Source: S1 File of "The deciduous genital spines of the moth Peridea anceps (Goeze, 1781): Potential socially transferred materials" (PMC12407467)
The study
The authors describe the cornuti of this prominent moth (Notodontidae). Cornuti are hard spines on the endophallus, the largely membranous lining inside the male phallic tube; in this species they are star-shaped, with several rays. The vesica is the part of the endophallus that can be turned inside out (everted). The authors use dissection, light and electron microscopy, counts, and filming of live males.

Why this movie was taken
To watch vesica eversion and ejaculation directly, without a female. Field-caught males were briefly exposed to dichlorvos (an insecticide) vapour, taped by the wings upside down to a glass plate, and the abdominal tip was filmed from the ventral side under a stereomicroscope. Single view, natural colours, no stain or fluorescent marker. Forceps are visible in the last frame; the paper does not describe their use in the filming. Frame interval, playback speed and scale are not stated; many frames are repeats. No clock or scale bar is visible in the first and last frames.

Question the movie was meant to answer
How does the vesica behave during eversion, does any material pass through it, and what, if anything, happens to the cornuti?

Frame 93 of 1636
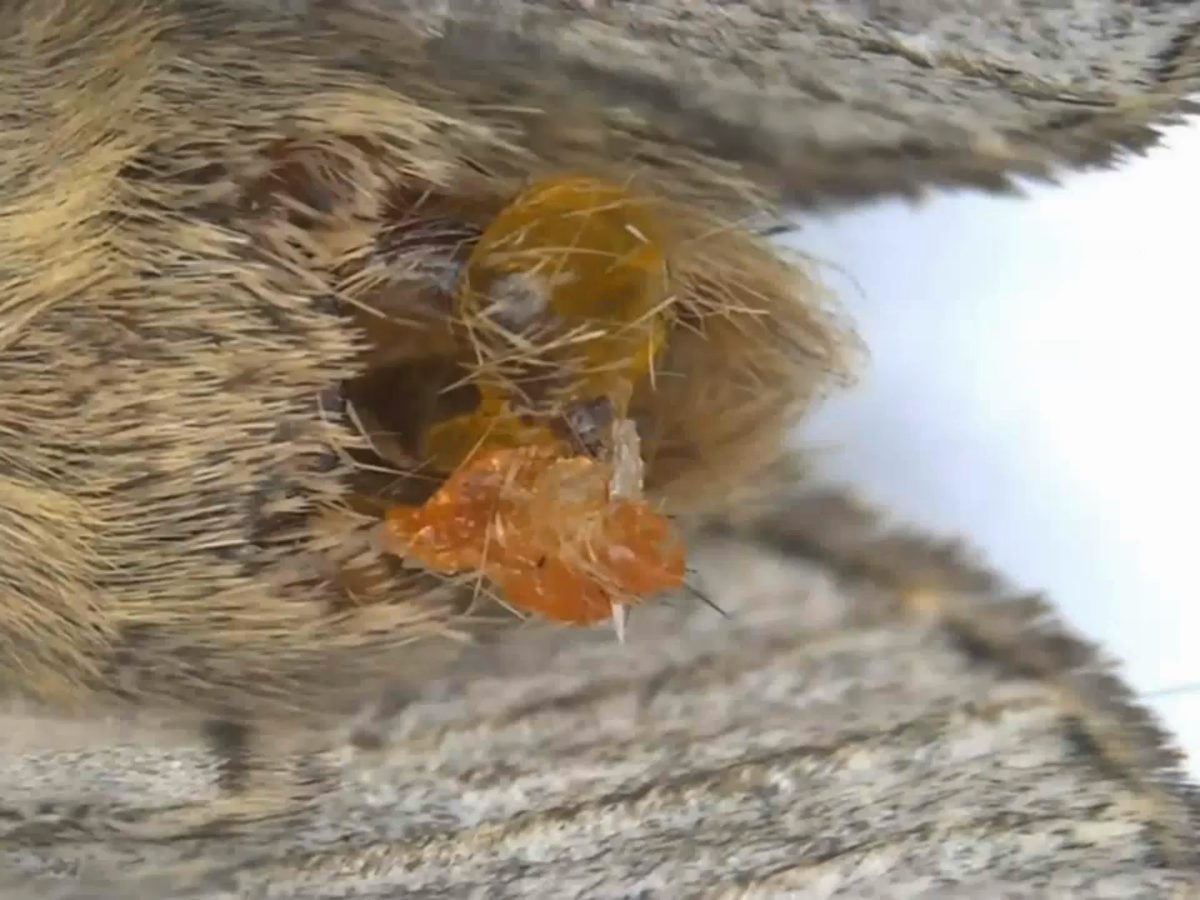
The system is the male moth's intromittent organ: a stiff phallic tube enclosing the soft endophallus, whose eversible part, the vesica, carries the star-shaped cornuti. In moths generally, muscles in the abdomen raise haemolymph pressure and turn the vesica inside out like a glove finger, so spines that pointed into the lumen come to lie on the outer surface; muscles then help withdraw it. During mating this happens inside the female, where the ejaculate passes through the vesica and forms a spermatophore. Here there is no female, and dichlorvos, which blocks acetylcholinesterase and so overstimulates cholinergic synapses, probably drives the muscles. The film can therefore show whether material passes through the vesica and whether cornuti stay attached or come off.

The male's genital region is already exposed among the parted abdominal scales. A smooth, translucent, rounded body bulges there, as expected of thin membrane distended by fluid, though a fluid drop is possible. Beside it lies a wrinkled, glistening mass with a pale, pointed strip against it. This mass could be partly everted vesica or extruded material; one frame cannot decide. Individual cornuti cannot be identified with confidence, and neither eversion nor ejaculation is yet shown in progress.

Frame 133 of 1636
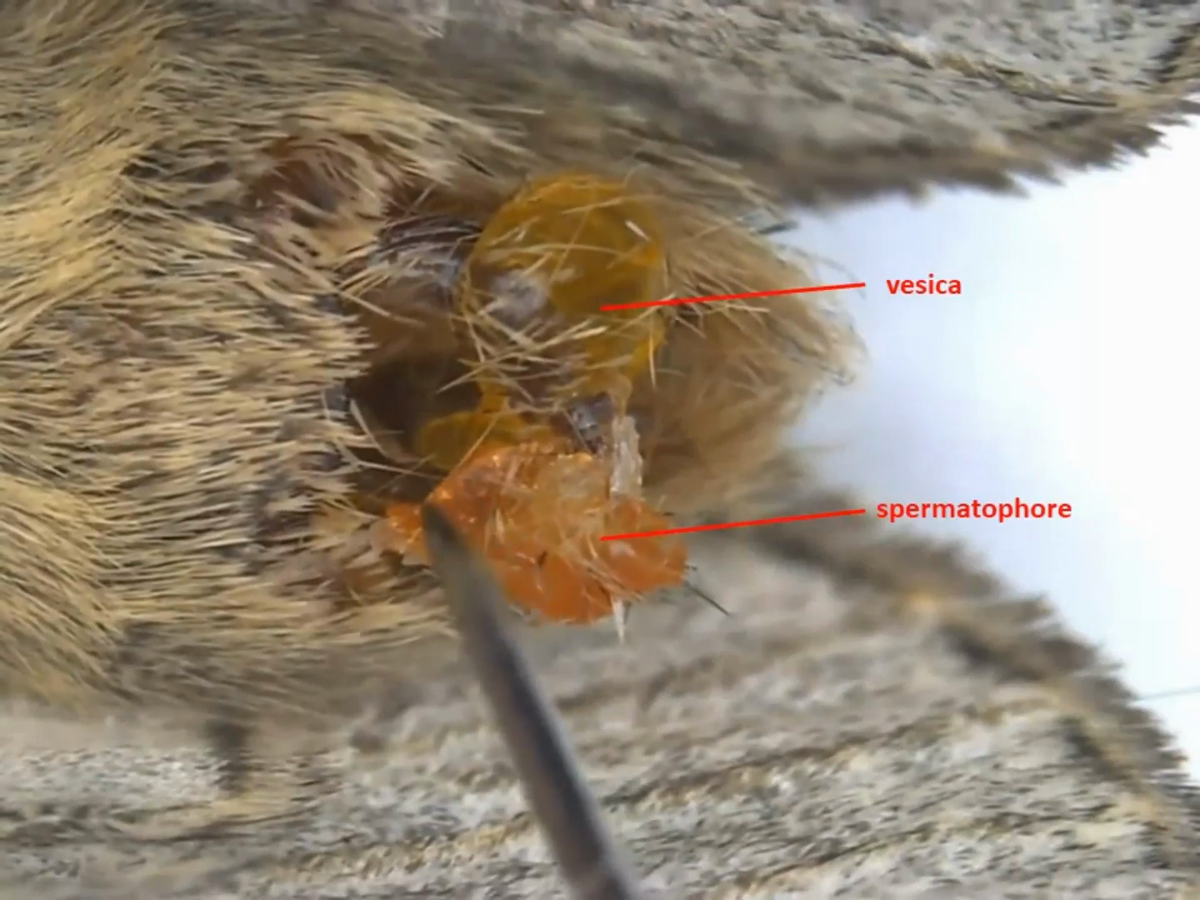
The male holds its vesica everted and inflated, and the authors' labels settle what the two structures are: the smooth, translucent body is the vesica, and the wrinkled mass beside it is the spermatophore. This resolves the earlier doubt, as the mass is extruded material and not partly everted vesica. Eversion and at least some discharge therefore came before these frames, although the passage itself is still unseen.

The vesica keeps its rounded outline without visible pulsing, so it is probably still held open by haemolymph pressure. In moths generally, a spermatophore is built largely from male gland secretions that set inside the female's tract. With no female tract to mould it, the secretion has probably gelled into this irregular lump; whether it contains sperm cannot be seen.

An instrument tip is brought to the edge of the mass, which barely shifts, so any movement that follows may be imposed by the observer. Cornuti remain unidentifiable, and their fate is open.

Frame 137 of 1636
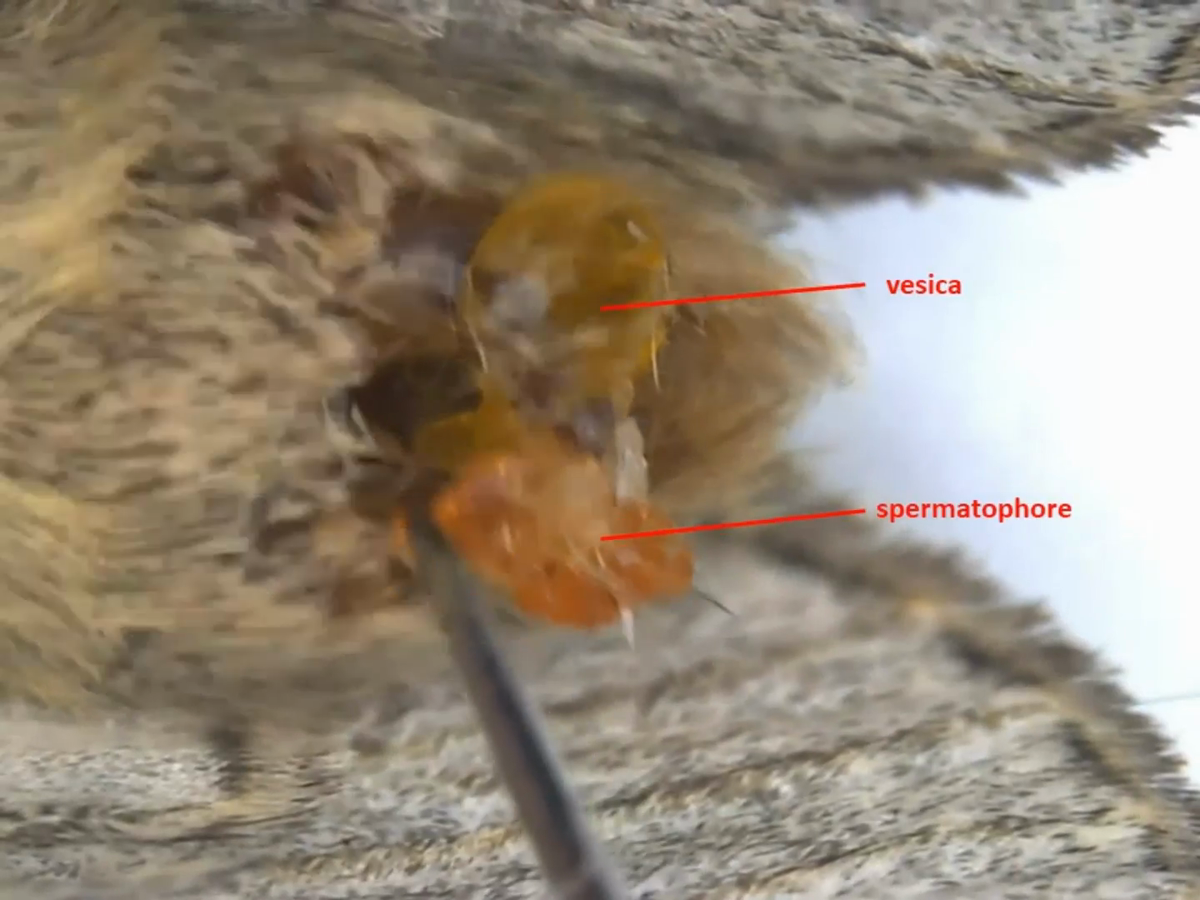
The male shows no clear movement of his own here. The vesica stays rounded and distended in the same place, so nothing suggests that it is either withdrawing or everting further. Its steady shape fits haemolymph pressure being held, though a membrane that is simply slow to deflate would look the same over so short an interval.

The spermatophore shifts very slightly away from the abdomen as the instrument tip works in at its inner edge, so this is probably a push from the observer and not fresh discharge. The lump and the pale strip against it move together, without smearing or flowing. That supports the earlier guess that the secretion has set into a cohesive gel. The vesica has not clearly followed, but the push is too small and too brief to test whether the two are joined.

Fine scales over the vesica fade as the image blurs, so their apparent loss is not evidence of movement, and cornuti cannot be assessed.

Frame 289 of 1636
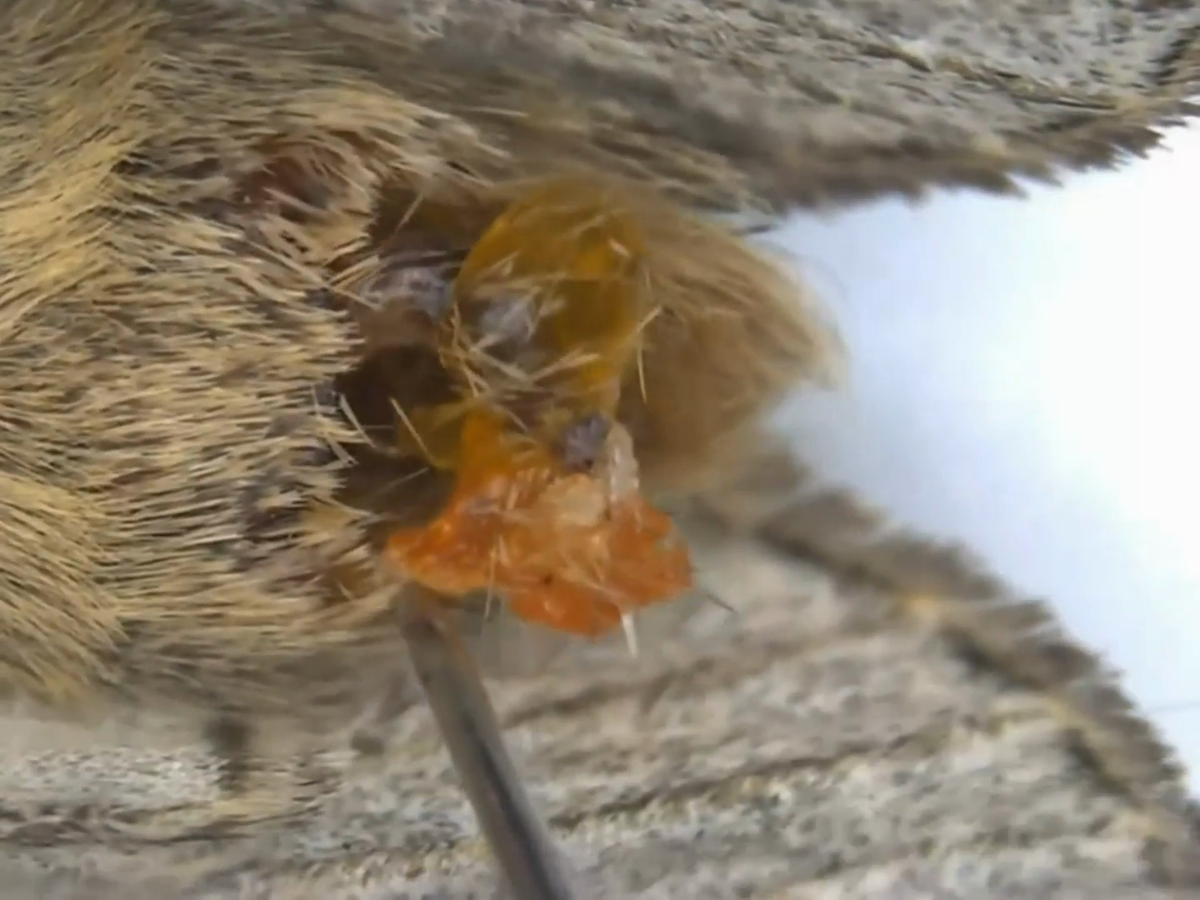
The male's vesica and spermatophore swing as one linked unit while the instrument works between spermatophore and abdomen, with no clear withdrawal or fresh discharge. Both lean toward the side from which the tip enters, the vesica by up to about half its own width, and the scale tuft at the abdominal tip follows less. They swing most of the way back as the tip is drawn out. This timing points to levering of the soft terminal segments. Active bending is not excluded, because in another moth treated with dichlorvos the vesica flexes and pulsates by itself (PMC10334621).

Twice the tip also pushes the spermatophore away from the abdomen, and both times it springs back with its lobes intact. That suggests a set, cohesive secretion held by an elastic attachment. Its inner lobe is partly hidden by the instrument, so its apparent broadening is mostly uncovering, not growth.

Amber, translucent tissue bridges the mass to the side of the vesica facing it. This could be secretion trailing from the ejaculatory opening, part of the vesica itself, or sticky contact. The vesica keeps its size as it tilts and shows no rhythmic pulse, so haemolymph is probably still held inside. Passage through it is still not witnessed. The slivers are straight and single, so no cornutus can be identified.

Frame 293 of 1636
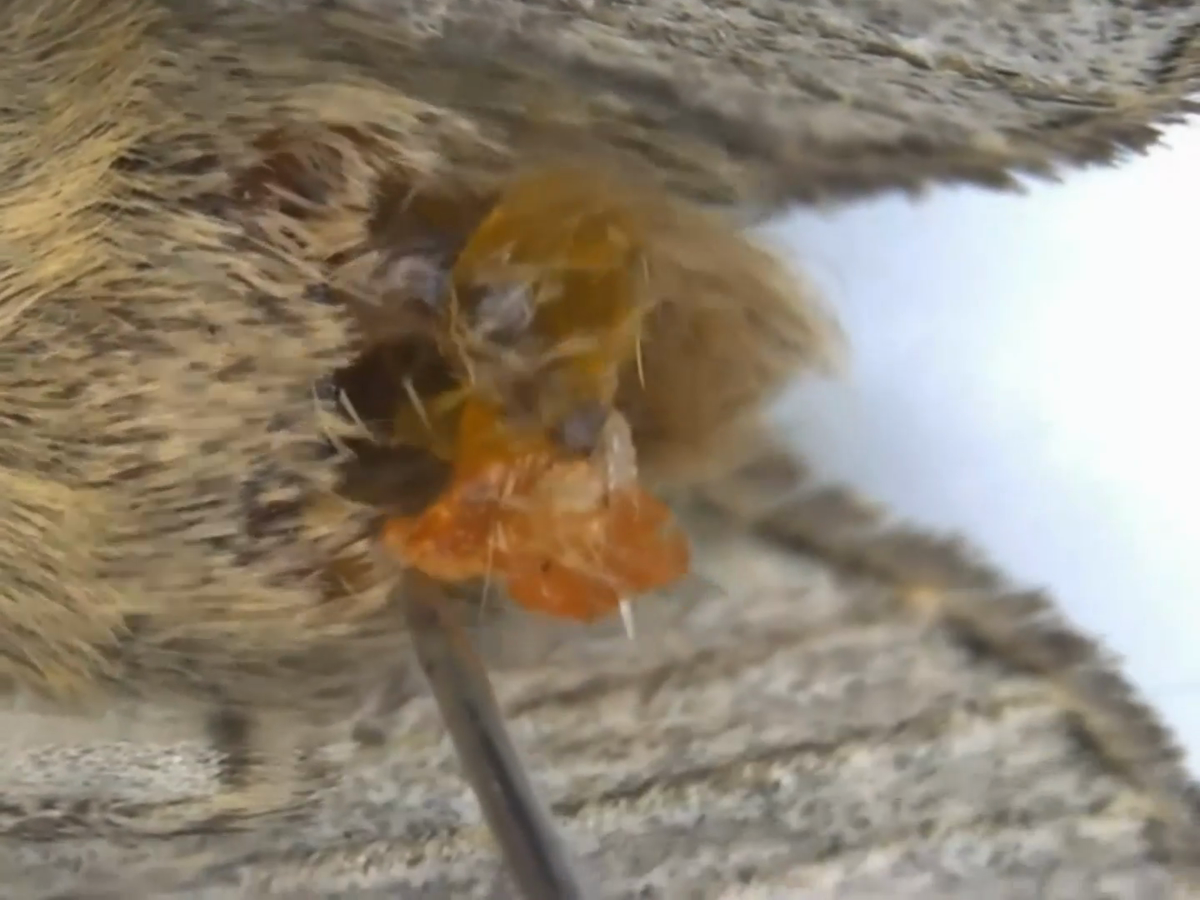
The male shows no clear new phase of eversion, withdrawal or discharge. The vesica stays rounded and distended without a visible pulse, which fits held haemolymph pressure but also a membrane that is only slowly deflating. The vesica, spermatophore and scale tuft at the abdominal tip move together, back away from the side where the instrument rests, while the abdomen and wing move less in the same direction. This looks like the end of the abdomen still swinging back after being levered, with some shift of the view added, and not like a fresh muscular contraction.

The spermatophore keeps its lobes, its adhering slivers and its spacing from the vesica, so the male is not drawing the mass back. The translucent tissue between the two persists without breaking or visibly thickening, so the mass probably remains attached there, with no sign that fresh secretion is feeding it. Cornuti still cannot be identified.

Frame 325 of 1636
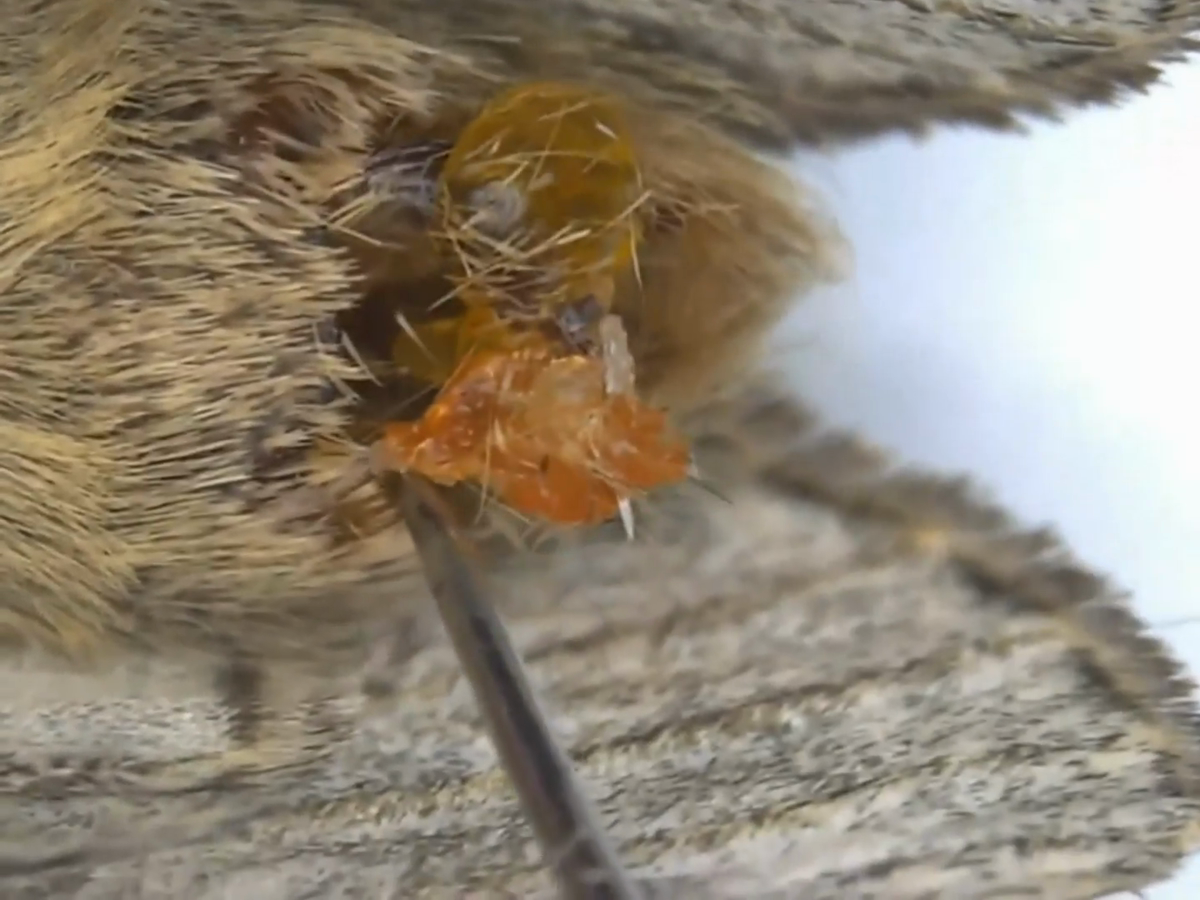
The male shows no clear eversion, withdrawal or discharge in this interval. The vesica stays round and taut-looking, neither pulsing nor wrinkling. Held haemolymph pressure, perhaps with its outlet closed by sustained muscle contraction, remains the simplest reading, but slow passive deflation is not excluded.

The vesica, the spermatophore and the tip of the abdomen shift together early on and then settle, with no obvious change in the spacing between vesica and spermatophore. The wings and the front of the abdomen move only a little over half as far, so part of this is a shift of the view and the rest, about a quarter of the vesica's width, is a real bend of the abdominal end back past its resting place. Recoil after the instrument's levering probably explains it, with the tip now resting at the spermatophore's edge, although a slow bend by the male's own muscles would look similar. The spermatophore again keeps its lobes, as expected of set secretion, and tissue or secretion still bridges it to the vesica.

With focus restored, the vesica carries long, straight, hair-like slivers, probably body scales stuck to moist membrane. None shows the several rays of a cornutus, so cornutus release is still undemonstrated.

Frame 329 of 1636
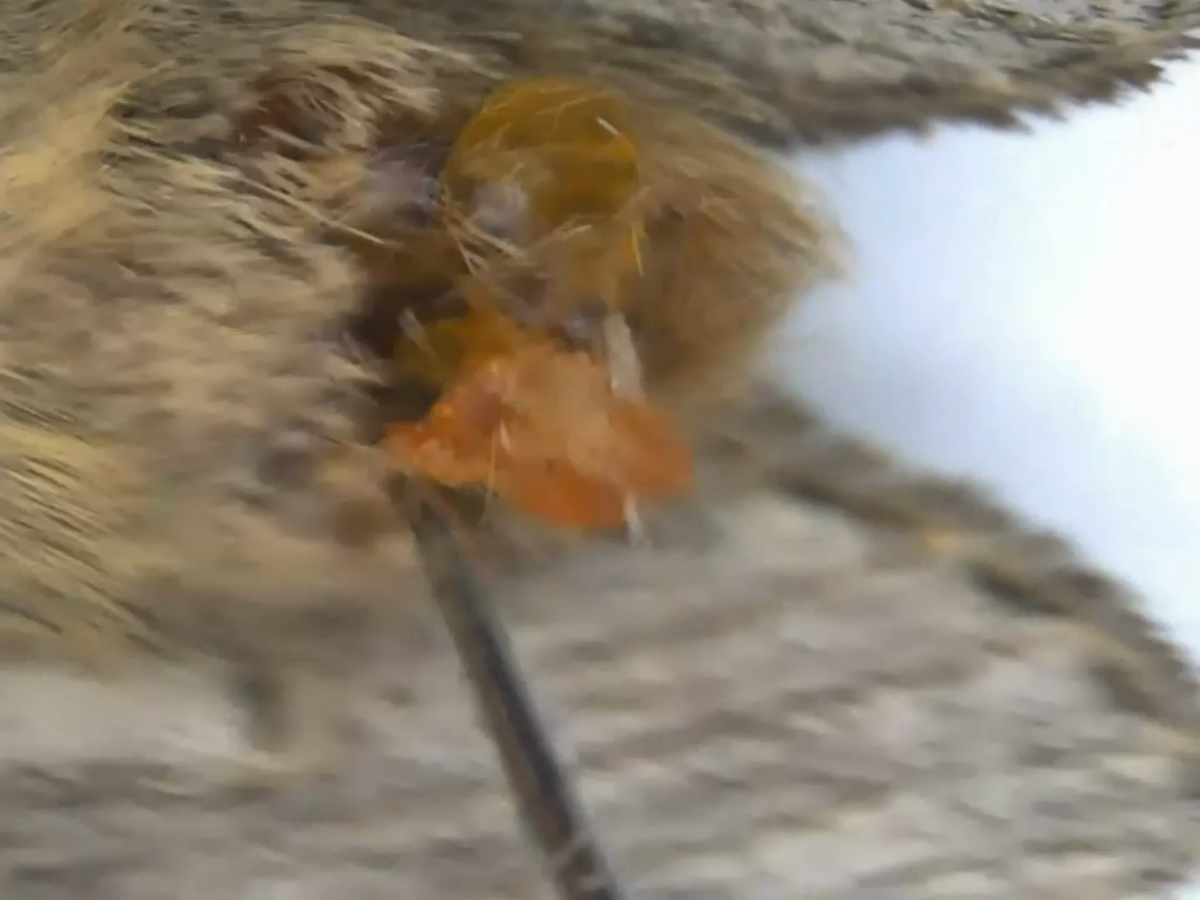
The male neither withdraws the vesica nor visibly discharges anything over this interval. The vesica keeps the same rounded, distended outline beside the abdominal tip, with no pulse or wrinkling. Sustained haemolymph pressure still explains this best, although over so few frames a membrane that was deflating slowly would look the same.

The spermatophore keeps its lobes and its place against the instrument tip, and the tissue or secretion bridging it to the facing side of the vesica neither parts nor visibly thickens. Nothing therefore suggests that fresh secretion is feeding it or that the instrument has detached it. Any displacement is slight and includes the wing margin, so it probably reflects movement of the view or specimen and not a muscular stroke.

The scales on the wings and abdomen smear as the image blurs, so the fainter slivers on the vesica cannot be read as shed, and cornuti cannot be assessed here.

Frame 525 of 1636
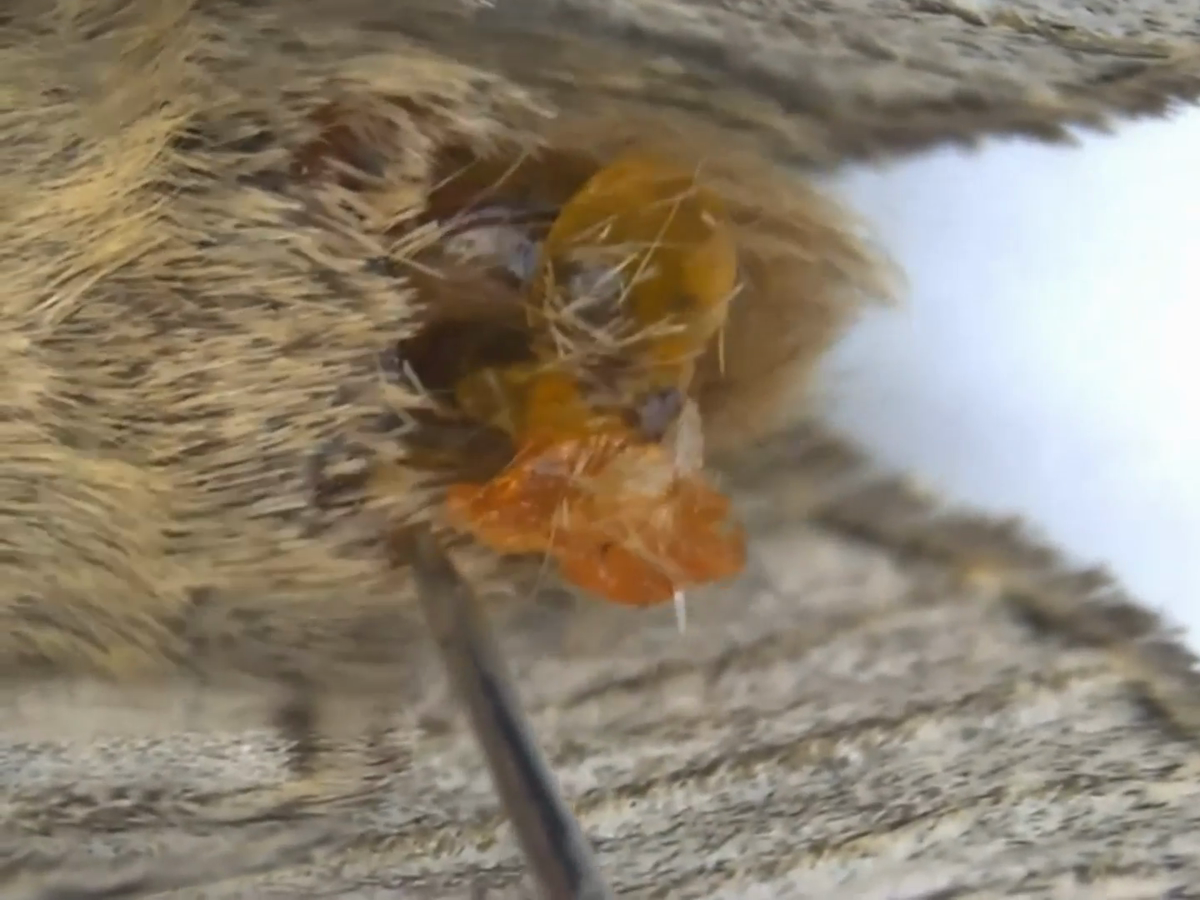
The male keeps the vesica inflated without help from the instrument, and no fresh discharge is visible. When the tip is drawn clear of the abdomen and mass, the vesica holds its rounded outline, so it is not being propped or squeezed out from this side. Internal haemolymph pressure remains the best explanation, with slow deflation still possible.

The vesica and spermatophore gradually swing back over this interval, toward the instrument's side and a little toward the tip of the abdomen, by about a third of the vesica's width. The vesica shows no clear enlargement. The swing begins as the tip pushes in between abdomen and spermatophore, but it continues after the tip has moved out to the far edge of the mass. A push alone therefore does not explain it all; slow relaxation of bent tissue or a weak contraction of the male's own muscles could add to it.

The same push shifts the spermatophore away from the abdomen, and the mass springs back with its lobes intact once the tip leaves. The translucent tissue between it and the vesica persists, so it is probably anchored there by secretion or tissue. The slivers are straight and single, so no star-shaped cornutus is recognisable.

